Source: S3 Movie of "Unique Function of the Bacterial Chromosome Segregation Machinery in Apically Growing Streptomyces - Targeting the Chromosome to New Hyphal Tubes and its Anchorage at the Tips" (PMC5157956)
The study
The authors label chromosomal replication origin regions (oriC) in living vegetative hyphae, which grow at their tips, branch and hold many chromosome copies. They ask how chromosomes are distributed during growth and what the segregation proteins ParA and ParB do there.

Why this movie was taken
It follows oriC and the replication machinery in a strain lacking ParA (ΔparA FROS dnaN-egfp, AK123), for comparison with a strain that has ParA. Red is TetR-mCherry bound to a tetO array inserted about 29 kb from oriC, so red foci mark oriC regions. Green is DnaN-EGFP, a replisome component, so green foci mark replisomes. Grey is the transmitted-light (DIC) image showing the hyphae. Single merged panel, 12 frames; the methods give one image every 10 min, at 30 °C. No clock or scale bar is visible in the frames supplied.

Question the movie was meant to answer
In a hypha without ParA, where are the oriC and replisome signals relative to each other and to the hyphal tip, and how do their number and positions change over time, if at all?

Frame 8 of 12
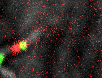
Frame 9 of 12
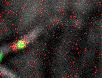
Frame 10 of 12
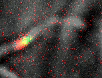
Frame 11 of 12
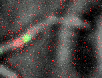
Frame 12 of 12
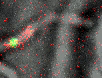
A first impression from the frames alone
OriC and replisome swap order in one interval, with the stronger oriC signal passing from rear to front. Seen: in frame 11 the order toward the tip is strong oriC, DnaN, weak oriC patch. In frame 12 the strongest oriC signal is tipward, weaker oriC lies around and behind DnaN, and the compact DnaN focus sits about two hyphal widths farther back. Drift is too small to explain it. Inference: two sister origins with equal arrays should give similar signals, so a reversal of which peak is stronger suggests either that several unresolved origins moved forward together or that focus favours different origins in the two frames. DnaN may have moved back, or one replisome may have disassembled while another assembled at the rear origin. Without ParA, such a large forward transfer of origin signal would need another driver, for example replication-linked DNA rearrangement.

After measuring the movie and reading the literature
Origin signal spreads; bright replication spot changes place
In one hypha without ParA, the blurred origin signal spread towards both front and rear over the last images while the bright replication spot changed from front to rear; no forward jump of the whole origin signal was detectable, and the cause cannot be read from images 10 minutes apart.

The identity of each spot cannot be tested here: there is no z-stack, no image between frames and no second delta-parA movie with DnaN. What follows is one event in one hypha.

The order of the two signals does change in the last interval. In frame 11 bright DnaN is tipward of most oriC signal; in frame 12 it is about 13 px, roughly 0.85 um, farther back, with a compact oriC focus ahead. Drift is about 2 px and both oriC parts are far above background.

The claimed forward transfer of oriC is not shown. The oriC centroid is +0.6, +2.0 and +0.7 px in frames 10 to 12, and none of seven fixed cuts gives a significant change in front share from frame 11 to 12. In frame 12 the signal is near half front, half rear. Against this, over frames 10 to 12 the far-front share does rise, 0.13 to 0.39 at one cut, and front signal grows in absolute terms; the rear share rises as well, at the edge of significance. Spreading both ways, begun before frame 12, fits better than a jump, but a small forward shift is not excluded. Peak rank is a weak guide: two S1 foci change rank without changing position.

The DnaN change has an ordinary reading. A dim DnaN spot sits on the front oriC in frame 12, above bleed-through, and another lies at the cropped rear edge in frame 11. The hypha had two DnaN sites in frames 4-5 and a reversal the other way at frames 5-6, so the order changed in 2 of 8 intervals. Two sites changing in relative brightness, through assembly and loss or focus, explain this without a replisome going backward. That is inference; in Caulobacter a dim DnaN focus need not be a working replisome.

S2, with ParA, has no reversal in its 3 scorable intervals but has the same end state in 4 of 4 frames.

The source paper prints this hypha on both sides of the swap (Fig 5A, S8 Fig) and marks front oriC, rear oriC and rear replisome at 80 min. It does not remark on the exchange in what I read. Its Fig 5D-E shows late, limited but frequent separation without ParA, which covers this hypha. Two-way origin splitting and DnaN focus fission and loss are known elsewhere.

Verdict: a real order change, already printed, most likely sister origins resolving and a change of dominant DnaN site. Nothing here requires an extra driver, though none is excluded.

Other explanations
1. Focus or sampling alone. For: oriC totals vary about twofold; DIC appearance changes at 9-10; two S1 foci change brightness rank without exchanging position. Against: both oriC parts and DnaN are strong in frame 12. No z-stack to test. About 15%.
2. A rear replisome advanced from the left edge as the front one faded: about 15 px from (0.9,51.2) to (13,42.3). For: replisomes follow the tip. Against: that spot is dim and cropped. Included in the best account; cannot be separated.
3. One replisome moved back about 0.85 um. For: the main-focus jump. Against: dim front spot remains, and replisomes generally follow the tip. About 8%.
4. Extra ParA-independent force carrying several origins forward. For: far-front share rises 10 to 12. Against: rear share rises too, centroid shift not detectable. Not excluded. About 5%.
5. Noise, drift, bleed-through. Against: checks. Below 2%. Some red pixels are clipped, so peak heights are weak evidence.

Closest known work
Nearest: PMC5157956 (source, opened): same hypha and frames; oriCs separate late and less without ParA but do separate. Left as new: only the remark that dominant DnaN changes side between frames.
- PMC5293282 (opened, passages): DnaN foci in other bacteria fission, fuse, assemble and disassemble. Different organisms; no oriC order swap in what I read. It also says assembled foci did not vanish and reappear at one place.
- PMC7305307 (opened, passages): in widened E. coli sister oriCs first leave in random directions and replisomes move independently.
- PMC2288635 (opened, passages): E. coli replisomes over short intervals are more dynamic than loci.
- PMC11043382 (opened, passages): Caulobacter dim DnaN focus that does not replicate DNA, absent in parA K20R; so the dim front spot need not be a replisome.
- PMC13121528 (opened, passages): Streptomyces smc mutant, oriC farther from tip; different question.

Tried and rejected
- Drift, noise and bleed-through as causes: rejected.
- Cutting oriC at the moving DnaN position (front 0.25 to 0.70): rejected, since the dividing line itself moves.
- My earlier wording that fixed cuts show no change: corrected. No 11-to-12 change is significant, but far-front share rises over 10 to 12.
- Conservation of total oriC: inconclusive.
- Unequal peaks as proof of several origins: rejected; S1 front v middle foci read 8037/6518, 5348/9099, 11491/10420, 10903/12796 in frames 7-10 with no exchange.
- S2 frame 3 left out of the order count: the brightest red there is another focus at the image edge.

